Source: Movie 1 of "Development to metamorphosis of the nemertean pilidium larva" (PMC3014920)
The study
The author rears larvae of the intertidal ribbon worm Micrura alaskensis in the laboratory from fertilization, feeding them unicellular algae, and describes their development. The pilidium is a transparent, helmet-shaped swimming larva with a ciliated band; the juvenile worm forms inside it, enclosed in a thin membrane, the amnion.

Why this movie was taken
It records metamorphosis, used here to mean the rapid transition from pilidium to juvenile. One live, unstained larva containing a juvenile is filmed on a microscope slide, in a single panel, with side illumination (dark-field appearance: tissue bright on black). There are no fluorescent markers; colours are those of the specimen under this light. Golden pigment granules highlight the larval ciliated band, and the amnion carries black and light brown pigment granules. Playback is stated as 2.5 times real time; no clock or scale bar is given. Some frames carry printed text captions. The larva's exact age is not stated.

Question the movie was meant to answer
What happens to the juvenile and to the larval body during metamorphosis, and over what time?

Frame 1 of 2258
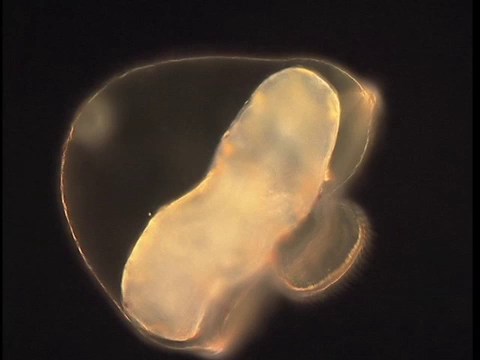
This late pilidium is two bodies in one: a transparent swimming, feeding larva and an almost complete juvenile worm inside it. The larva's thin epidermis forms a dome around a clear, gel-filled blastocoel. Cilia along the band edging its lobes and lappets drive swimming and help capture algae. From other work on pilidia, the juvenile arises from separate imaginal discs that grow and fuse around the larval gut, so worm and larva share a gut while most larval tissue remains outside the juvenile.

Here the larva is still intact. Its epidermis makes an unbroken outline around the dome, and a lappet on the oral side keeps its golden-pigmented band and fringe of cilia. The blurred patch against the dome opposite this lappet is probably the apical organ, out of focus. The opaque juvenile spans the larva from lobe to lobe. Along its flank facing the dome, a thin, slightly raised film carrying small granules is probably the amnion, still enclosing it. Which end is the head is not clear from this frame.

To emerge, the worm must breach both amnion and larval epidermis. The movie asks how it does so, how quickly, and what becomes of the larval body; no breach is visible yet.

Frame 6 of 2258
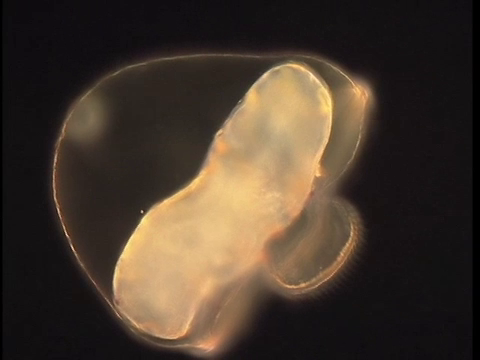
Larva and juvenile still behave as one intact unit, with no sign that emergence has begun. Over these few frames the whole animal shifts slightly toward its dome side without changing shape. The juvenile keeps its place against the larval epidermis and the probable amnion stays along its flank, so the worm is not yet pushing through either layer.

A tiny speck beside the juvenile keeps the same spacing from it and from the dome wall. That fits a granule or cell held in the blastocoel gel or on the amnion, though it could also lie outside the larva in another plane.

The lappet's cilia are still extended, and their beating could nudge the larva along. A passive drift or a small movement of the slide would look the same. With no bending or squeezing visible, juvenile muscle activity cannot be judged over so short an interval.

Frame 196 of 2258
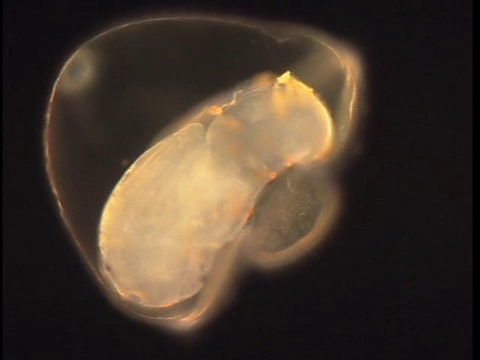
The juvenile is now actively moving inside its amnion, probably by contracting its own body-wall muscles. Its narrower end, probably the head, bends and pushes toward the dome, then swings back toward the larva's edge on the lappet side. It next pulls in sharply, and the trunk becomes short and round. In the current frame that end has swelled out again into a broad, blunt lobe, set off from the trunk by a notch. Shortening one region while another widens is typical of a soft worm using circular and longitudinal muscles against a nearly constant body volume.

The retraction leaves the amnion slack. It crumples into a pigment-bearing peak and folds beside the narrow end, which strengthens the earlier identification of that film. Whether it has also torn there is unclear.

The larval epidermis still encloses the worm, though it is now dimpled near the narrow end. Larval muscle contraction or tension from the moving worm could explain this.

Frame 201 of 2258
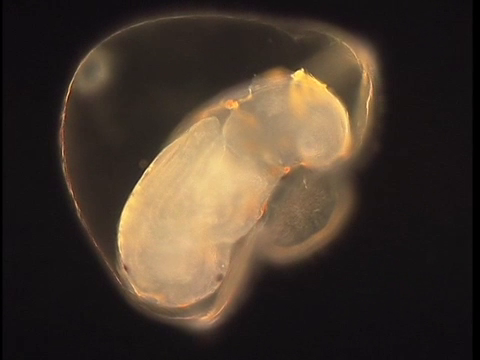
The juvenile keeps working its body-wall muscles, and the activity now shows at its broad end too. Within a few frames a crease on the lappet-side flank deepens into a notch and sets off a rounded terminal lobe, while the opposite, dome-side flank stays smooth. That one-sided folding fits local muscle shortening or a slight bend, more than a ring of circular contraction. The swollen far lobe hardly changes shape.

Two dark spots, one on each side of the rounded lobe, become sharper as it moves. Their pairing suggests eyes, but black amnion granules seen at the edge would look similar. If they are eyes, this broad end is the head, so the earlier guess that the narrower end is the head should be held as open.

The dimple in the larval epidermis persists at about the same depth even though the worm's nearby end no longer pulls on anything visible. The outline is unbroken across it, so it is a fold rather than a tear; a larval muscle holding it is one possible cause. The whole larva drifts with its worm, and neither end has broken through the epidermis.

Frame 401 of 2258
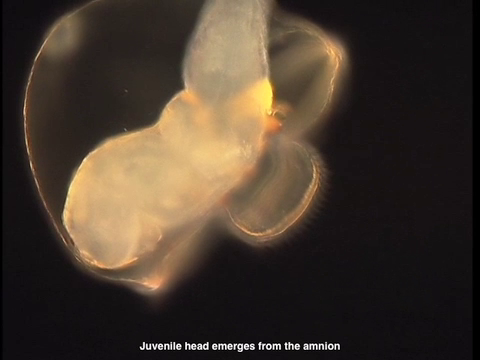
The juvenile has put its head out through the amnion, as the caption confirms. It first curls up, folding the narrow end back against the trunk, and the slack amnion, now labelled, bunches into a pigmented peak. It then straightens, and a pale, blunt tip free of the film pushes out and quickly lengthens across the blastocoel to the dome. Probably circular muscles narrow the body and drive the soft tissue forward.

The amnion has slipped back into a pigmented collar around the base of the exposed head, with the trunk bulging just behind it. A narrow opening gripping the worm would explain this, though whether it is a tear or a pre-existing pore is not visible.

The narrow end is therefore the head, and the paired spots at the broad end were probably amnion granules, not eyes. The tip is out of view, so a breach of the larval epidermis cannot be confirmed. The lappet keeps its ciliated band.

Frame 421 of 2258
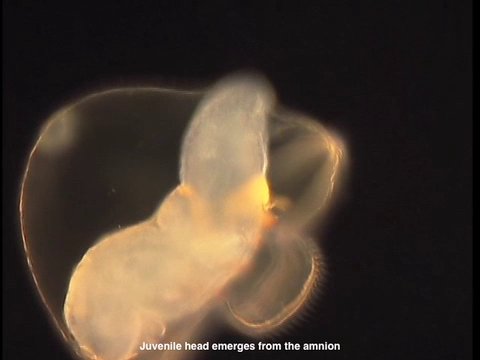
The juvenile's head is now pressing into the larval epidermis, the last layer between it and the outside. With the whole head back in view, its blunt tip first lies at the dome's edge, between the dome and the neighbouring lobe. The head shortens slightly, then lengthens again until the tip projects past the dome's outline and leans a little toward that lobe. Circular muscles squeezing the head against nearly incompressible tissue would probably drive this extension.

Whether the epidermis has torn is still unclear. It may be stretched thin over the blurred tip, the tip may have broken through, or the head may only overlap the outline in another focal plane. The rest of the dome stays rounded, so there is no general collapse.

The trunk hardly changes shape and the pigmented collar stays at the head's base, so the amnion has not slid further back: this thrust is mainly the head's own extension. The larva and worm shift together, which tells us nothing about emergence.

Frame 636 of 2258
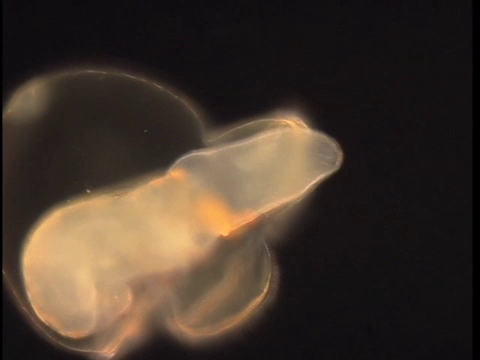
The juvenile's head is probing for a way out, and has moved its push from the dome to the neighbouring lobe. It first flattens against the dome, stretching the epidermis over its tip, then bends, shortens and swings into the lobe. The dome springs back to a smooth curve, so the earlier projection there was most likely stretching, not a breach. Bending probably comes from longitudinal muscles shortening along one side.

Inside the lobe, the head works in repeated thrusts against the far margin. The tip narrows to a blunt cone, flattens and broadens, narrows again for longer, rounds off briefly, and then projects farther past the margin than before, with a wider shoulder behind. Circular muscles probably squeeze it forward each time, and longitudinal muscles or the taut epidermis push it back. The narrow tip could be passing through a tight hole or still wearing stretched epidermis; its repeated rebound favours stretched epidermis, but its fine streaks do not settle it.

The trunk straightens behind the head and its bulge flattens, so it may now add to the thrust. The pigmented collar stays at the head's base: the amnion still encloses the trunk.

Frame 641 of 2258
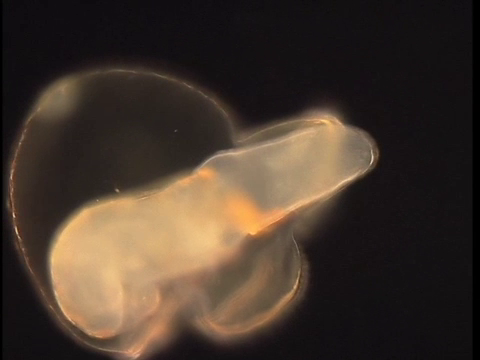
The juvenile keeps up its thrust through the lobe, and only the tip of its head gains ground. The tip pushes slightly farther past the lobe's margin and becomes rounder, while the shoulder behind it, the pigmented collar and the trunk keep their spacing. The collar has therefore not slipped, and the trunk adds no visible push over these few frames. Circular muscles in the front of the head are probably still squeezing tissue forward.

The fine streaks in the tip fade as its rim brightens. Wrinkles being pulled smooth could explain this, in the worm's own skin or in epidermis stretched over it, but so could a slight change of focus. A breach remains unproven.

Larva and worm shift together, which brings more of the dome into view. Its epidermis is smooth and continuous there, and the probable apical organ keeps its place. If the head has broken through, the hole is local and has not collapsed the dome.

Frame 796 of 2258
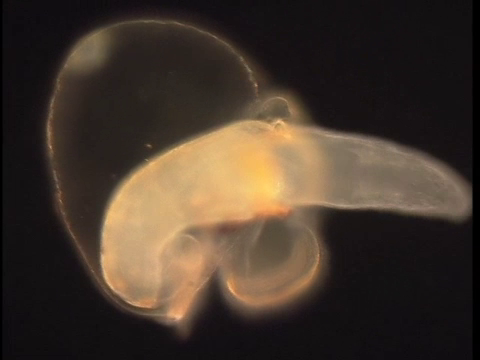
The juvenile has ruptured the larval epidermis, as the caption confirms, and its head now reaches freely outside. The head first draws back into a short, blunt lobe, then thrusts and rebounds twice more while its leading edge puckers, probably overstretched epidermis. On the next thrust it shoots far past the lobe in about a second, with nothing visibly stretched over it. Repeated loading followed by sudden release fits an elastic sheet giving way. The head then sweeps as a long taper toward the remaining lappet and back, with nothing holding its tip.

The lobe's tissue is left bunched into a small fold beside the dome and a blurred cuff around the head's base, probably epidermis slipping back from the hole. The dome stays rounded, so the breach is local. Just before it, the apical organ is drawn inward, flattening the dome there, and returns as the head breaks out. In this species a muscle links that organ to the larval esophagus (PMC5655816); its contraction is a likely cause, but any help to the rupture is a guess.

The trunk remains inside behind the pigmented amnion collar, arching more tightly around a clear, round-ended, double-edged structure. This is probably the worm's own tail end folded forward, perhaps the caudal cirrus, which this species forms before metamorphosis (PMC4426647); larval gut is less likely. The lappet keeps its ciliated band.

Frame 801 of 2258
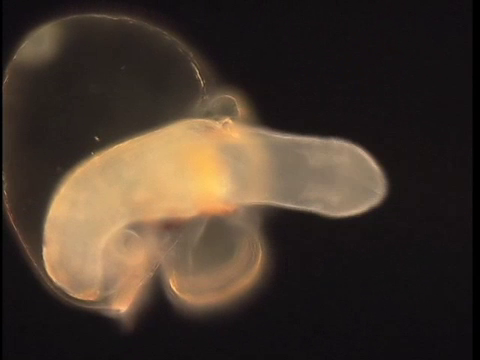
The juvenile is pulling its freed head back a little after the long reach. The tapered tip shortens by a noticeable fraction of the head's length and swells into a blunt, rounded club, with a slight waist between it and the cuff of larval tissue. Shortening with widening fits longitudinal muscles contracting while the circular muscles near the tip relax, so that tissue volume is conserved. A lean toward or away from the viewer could account for some of the lost length, but not for the broader tip.

The head is not yet hauling the body out. The trunk keeps its arch, the pigmented amnion collar stays at the head's base, and the fold of torn epidermis hardly changes. The whole animal shifts and turns slightly as one, so that movement is not progress through the hole. The dome and remaining lappet also keep their shape despite the breach.

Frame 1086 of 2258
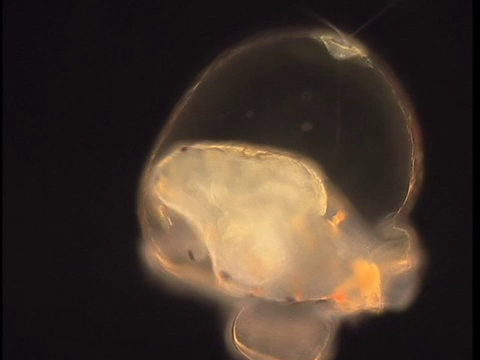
The juvenile does not go straight from freeing its head to leaving; it explores outside, then pulls back into the larva. The head alternates between a long taper and a broad, blunt shape, sweeps toward the lappet, and tapers again. It then withdraws quickly, leaving no head projecting through the hole, while the trunk shortens and thickens into a folded mass. Longitudinal muscles along the body probably drive this recoil, so emergence is reversible at this stage.

The orange collar stays at the opening as the worm retreats behind it. It is continuous with the collar that has ringed the head's base since the head left the amnion, so the head has probably drawn back through its own amniotic opening. Dark granules along the trunk fit the same membrane, which carries red-brown spots in this species (PMC4426647). A ciliated edge of larval tissue lies against the collar, so some ciliated-band pigment could be mixed in.

The apical organ is now confirmed by its long ciliary tuft. It was drawn inward, released and drawn in again, and now lies nearly flush with the dome, perhaps tugged by larval muscle. The dome stays full despite the breach.

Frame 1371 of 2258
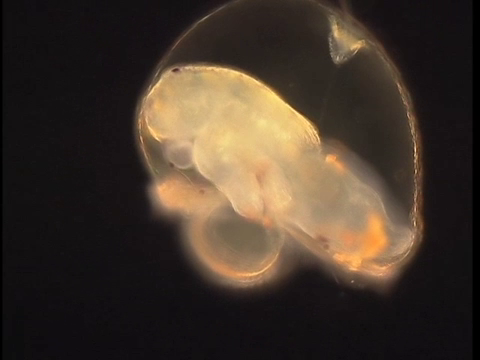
The juvenile relaxes from its retracted, folded state and lengthens toward the breach, but still does not leave. Its rounded mass first stays compact, then stretches into a longer body aimed at the torn side, probably as circular muscles squeeze and longitudinal muscles relax. A pale, blunt lobe briefly projects past the orange collar and then disappears. It may be the head tip testing the exit, though a flap of larval tissue is possible. The rear stays against the dome, with dark granules that fit amnion still covering it.

Larval muscle is still working. The apical organ is pulled deep into the dome, released, pulled in again, and now is partly released. A faint strand runs inward from it, and other pilidia have a muscle there, which strengthens the earlier suggestion of larval tugging. The dome rebounds each time, so it stays elastic despite the breach.

A cleft opens on the trunk's lappet-facing side, possibly the juvenile's mouth or just a body fold.

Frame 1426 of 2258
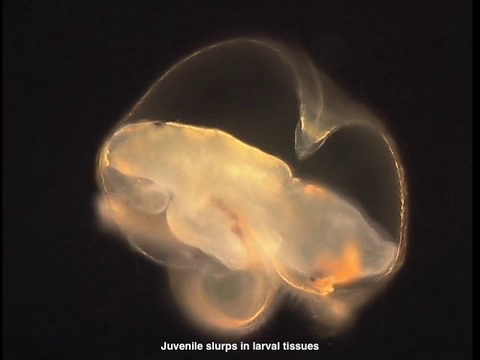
The juvenile has begun swallowing the larval body while still largely inside it, as the caption confirms. The trunk cleft is therefore most likely its mouth, not a body fold, and its position behind the head fits the usual place of the mouth in this group of worms. A faint pigmented streak at the cleft darkens and extends deeper into the trunk, while a strand of larval tissue still runs into the opening. The streak is dark red-brown, closer to the amnion's granules than to the golden ciliated band, so amnion lying over the mouth is probably among the first material to enter the foregut. Mouth and gut muscles, perhaps helped by cilia, would draw it in. Feeding this way would recover material from the discarded larva.

The apical organ is pulled sharply inward early on, folding the dome into a deep funnel, and then stays down. Its first pulls came before any pigment appeared in the mouth, so larval muscle running from the organ to the larval esophagus (PMC5655816) explains those best; swallowing may now add to the tension. Most of the dome and the ring-shaped lappet remain outside the worm, so ingestion has only begun.

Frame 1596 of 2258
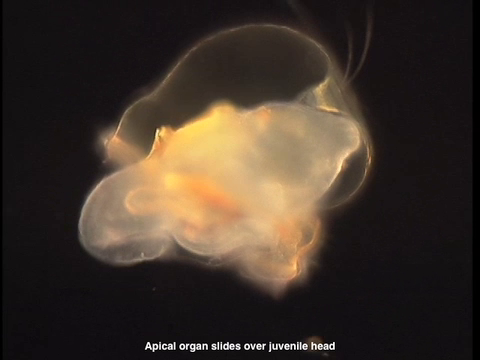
The juvenile is swallowing its larva steadily, and the larval epidermis is being drawn over its head toward the mouth. A pigmented clump beside the head slides back to the mouth and passes in, with elongated dark granules along its edge, as a bright orange mass grows in the trunk. This clump is the collar left around the head, so the worm is probably eating its own amnion here, with larval tissue mixed in. The ring-shaped lappet still has its golden band outside; it is pulled up against the mouth and crumples. Gut muscles and cilia probably supply the pull.

The apical organ leaves its deep funnel and shifts onto the head, as the caption confirms, with its ciliary tuft still extended. Traction through the connected epidermis would explain this, though the head also swings up to meet it.

The rear of the trunk now bulges out as a pale, rounded lobe while the head remains under the shrinking dome. The tail end is therefore freed before the head, probably because the enclosing tissue is hauled off it toward the mouth. The film along the trunk's dome side wrinkles and gathers into peaks, probably amnion slipping off, while dark granules on the rear lobe pass out of view.

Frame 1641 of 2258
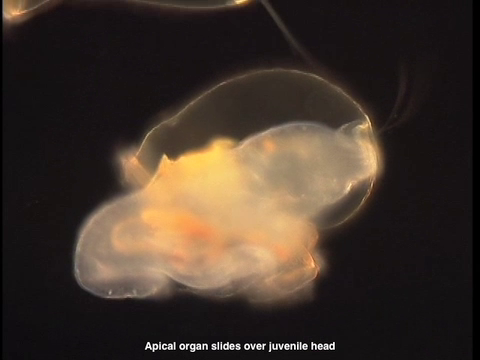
The larval epidermis keeps being drawn over the juvenile's head, carrying the apical organ toward the head's tip. At first its plate spans a tent-like gap between head and dome. That gap closes until the plate is only a small fold at the tip, and its ciliary tuft tips outward as the plate rounds the curve. The head also pushes forward against the dome wall, so the shift combines the head's own extension with probable traction from swallowing. A bright, crinkled rim where they meet fits epidermis bunching there, and only a pocket on the mouth side of the tip stays open.

The orange swallowed mass moves a little deeper, toward a pale loop in the rear lobe that is probably the blind end of the gut. Gut-wall contraction could drive this. The dome flattens slightly, and the lappet at the mouth becomes more compact, so ingestion continues slowly.

The long strand above the dome belongs to a second larva entering view, not to this one's tuft.

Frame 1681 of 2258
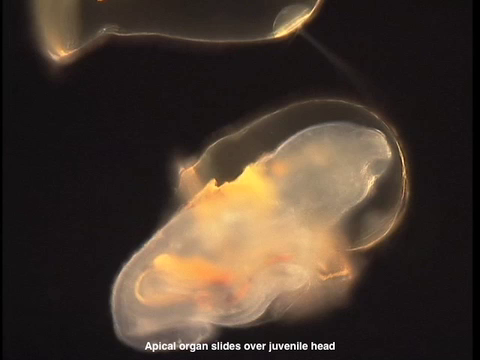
The larval epidermis probably continues to slide around the juvenile's head, carrying the apical organ from the tip toward the mouth side. The organ's plate first narrows to a point between head and dome. Then contact at the tip is lost, a clear gap opens, and the dome springs back to a smooth curve. A bright, crinkled patch remains just mouthward of the tip, in a shallow notch, and is probably the plate or bunched epidermis. The tuft is no longer visible; a focus change as the gap opens could hide it, so the organ's exact path is uncertain.

The juvenile also straightens, and the flank between amnion folds and rear lobe becomes smoother. Its head later lifts closer to the dome's roof, probably through body-wall muscle action. The lappet at the mouth shows only a short, pleated golden band, consistent with continued gathering toward the mouth. The gut loop and swallowed mass look sharper, but this is mostly focus: no clear advance of food can be claimed.

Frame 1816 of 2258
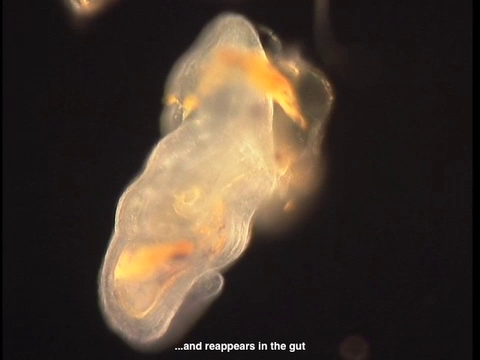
The juvenile has swallowed the larva's apical organ, as the captions confirm, and is pulling the dome off its own head. A pale, rounded body gathers at the mouth, moves into the trunk as a long oval, then rounds into a ring-like form midway along the gut. This is most likely the apical organ, still recognisable and so not yet broken down. Muscles of the foregut and body wall, perhaps with cilia, probably carry it along.

The pigmented fold on the head's far flank slides across the head and ends as a streamer hanging on the mouth side. That movement fits a connected sheet being reeled in. Round red-brown granules stud the fold, matching the spotted amnion of this species (PMC4426647), so the amnion gathered off the trunk is probably being hauled over the head, with the dome's pigmented margin dragged along beside it.

The dome stays taut until late, then quickly shrinks to a crumpled pocket beside the mouth, and the head's tip comes free. Losing its blocked-off, gel-filled space would explain this sudden collapse. The earlier swallowed mass stays near the gut's blind end.

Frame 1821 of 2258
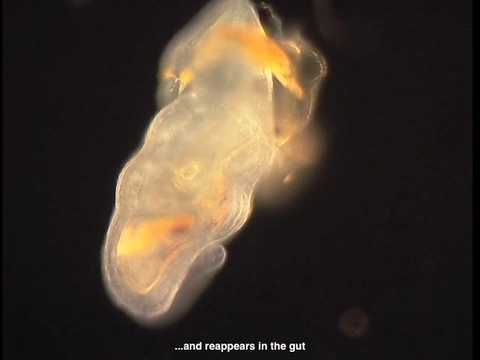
The juvenile pauses in its visible swallowing over these few frames. The ring-like remnant that is probably the apical organ keeps its distance from the orange mass near the gut's blind end, so no gut-wall contraction carries either one along. The body-wall creases and rear lobe also hold their shape. Worm and remaining larval tissue turn slightly together, probably from ciliary beating or drift, and this does not advance metamorphosis.

Much of the larva is still outside the mouth. Golden-pigmented tissue runs across the head from a fleck on one flank to the streamer on the other, beside the crumpled dome pocket. Neither visibly shortens, so intake is probably intermittent, though so short an interval cannot prove it.

The small rounded projection near the rear keeps its place. It may be the caudal cirrus, a tail filament typical of *Micrura*, but a folded rear end or loose amnion could look similar.

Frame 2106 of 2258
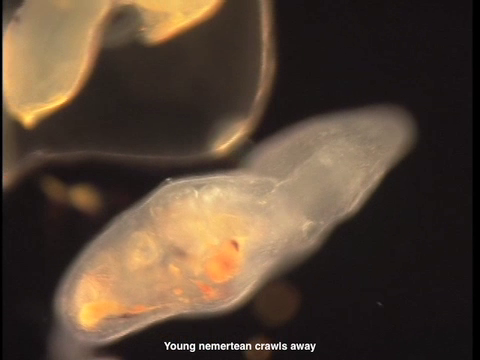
The juvenile finishes eating its larva and moves off as a free worm, as the captions confirm. The last golden-pigmented tissue gathers into a ragged clump at the mouth, and the dome pocket vanishes. A narrow streak then runs from the clump into the foregut and thickens while the clump outside shrinks. By the end, no larval tissue is visible on the head, and a compact orange mass with a dark granule lies midway along the gut. Foregut muscles and cilia probably carried it there.

The ring-like form, probably the apical organ, and the older mass at the gut's blind end remain recognisable, so swallowing has far outpaced digestion. Intake did resume after the pause.

The head bends against the second larva's dome, then lengthens past it. Nemerteans usually glide on epidermal cilia over mucus, so muscle probably shapes and steers here while cilia propel. The rear projection persists, which makes loose amnion less likely, but a caudal cirrus is still unproven.

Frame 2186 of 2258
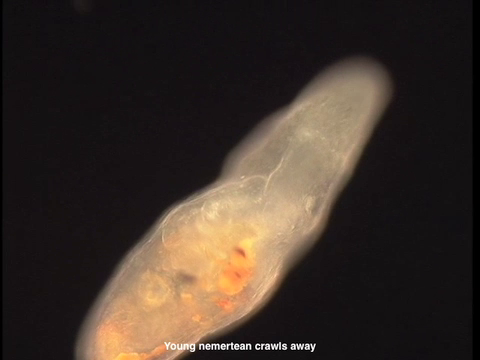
The juvenile now behaves as a free worm, steering with its head while its trunk carries the swallowed larva. The head bends to one side, swings back, bends again and then straightens into a long taper in line with the trunk, shortening slightly at the end. Alternating contraction of longitudinal muscles on the two flanks probably bends it, and circular muscles probably lengthen it. The second larva passes out of view, but the slide may have been moved to follow the worm, so neither its speed nor the cilia's share in propulsion can be judged.

The meal stays in order despite this bending: the orange mass midway along, the ring-like probable apical organ and the older mass at the blind end keep their sequence. The midway mass changes outline and shows a second dark granule, more likely from being squeezed or turned than from digestion. No further larval tissue enters the mouth, which supports ingestion being complete.

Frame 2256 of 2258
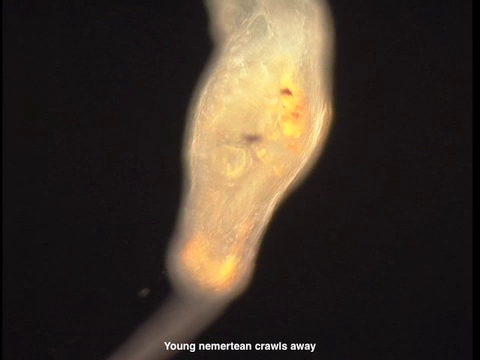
The juvenile stretches out and moves off headfirst, revealing a worm-like body plan complete to the tail. Its head first shortens slightly, bends, then extends out of view as the trunk follows. The rear trunk narrows behind the bulge holding the meal, probably through circular-muscle contraction. Epidermal cilia probably propel the worm, though the slide may also have moved.

A long, pale, tapering filament now trails from the rear. This is very probably the caudal cirrus, which strengthens the earlier suggestion. The orange mass at the gut's blind end stops short of it, so swallowed tissue has not entered the filament.

The midway mass, ring-like probable apical organ and rear mass keep their order and remain recognisable, so the larva has become a meal not yet digested. At ordinary frame rates and 2.5-fold playback, the whole sequence would span only minutes, although edits could hide time. Such speed fits muscles and probably cilia discarding and eating the larva after the worm was already built, rather than new growth.

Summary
A nearly complete juvenile worm frees itself from its transparent larva and then eats it, probably using body-wall muscle, foregut muscle and cilia. At frame 1 the worm lies folded in its amnion inside intact larval epidermis. The frame rate is not given; the captions last about 72, 120 and 168 frames, whole seconds at 24 frames per second, so the times below assume that rate, 2.5-fold playback and no cuts.

- By frame 401 (about 42 s), the head is out of the amnion. It then thrusts repeatedly at the dome and a neighbouring lobe.
- Between frames 697 and 705 (about 73 s), the head bursts through the epidermis; the hole is local and the dome stays full.
- By frame 1086 (about 1.9 min), the worm has pulled back inside.
- By frame 1426 (about 2.5 min), it is swallowing pigmented tissue, probably its amnion first. Epidermis and apical organ are then drawn over the head toward the mouth, and the tail end comes free before the head.
- By frame 1816 (about 3.2 min), the apical organ is swallowed and the dome has crumpled.
- By frame 2106 (about 3.7 min), no larval tissue is visible outside.
- By frame 2256 (about 3.9 min), the worm moves away with recognisable remnants in its gut and a tail filament, very probably the caudal cirrus.

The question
The movie answers the question clearly for the sequence of events and partly for their duration. The juvenile's head leaves the amnion (about 325–401), ruptures the larval epidermis (697–705), and the worm swallows larval tissue (from before 1426 to about 2061) and moves off (2069–2256). Most of the visible larval body, including apical organ and ciliated-band tissue, ends inside the worm. So, very probably, does much of the amnion: its pigmented collar can be followed into the mouth, and other work finds amnion pigment in the juvenile stomach (PMC4426647). The whole process probably takes about 4 minutes, or 3–4 at 25–30 frames per second. Other accounts of this species give a minute or less (PMC4426647) or a matter of minutes (PMC5655816). The frame rate is inferred, cuts could hide time though no obvious one is seen, and one larva cannot show variation. The movie does not show whether the meal is digested or what triggers metamorphosis.

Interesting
1. The apical organ is repeatedly pulled inward and released, starting just before the breach (frames 685–697) and well before any tissue is seen entering the mouth. Larval muscle is therefore probably still active; a muscle joins this organ to the larval esophagus in this species (PMC5655816). It might help fold the dome toward the mouth. I am sure of the movement, fairly sure that swallowing did not cause the early pulls, and guessing at their use. Cutting the muscle strand with a laser, or imaging calcium in it, would test this.

2. The juvenile withdraws after its head is free (frames 801–1086), then eats while partly inside. Retraction may position the mouth against larval tissue, or simply be an escape response. The withdrawal is clear; its purpose is a guess. Filming many larvae undisturbed, without slide pressure, would show whether it always precedes feeding.

3. A ring-like body, probably the apical organ, stays recognisable in the gut from frame 1816 to 2256. Swallowing outpaces digestion, so the larva could be a first food store. Nutritional use is untested here. Labelling larval tissue and tracing it into juvenile tissue for days, or comparing the growth of worms prevented from eating it, would test this.

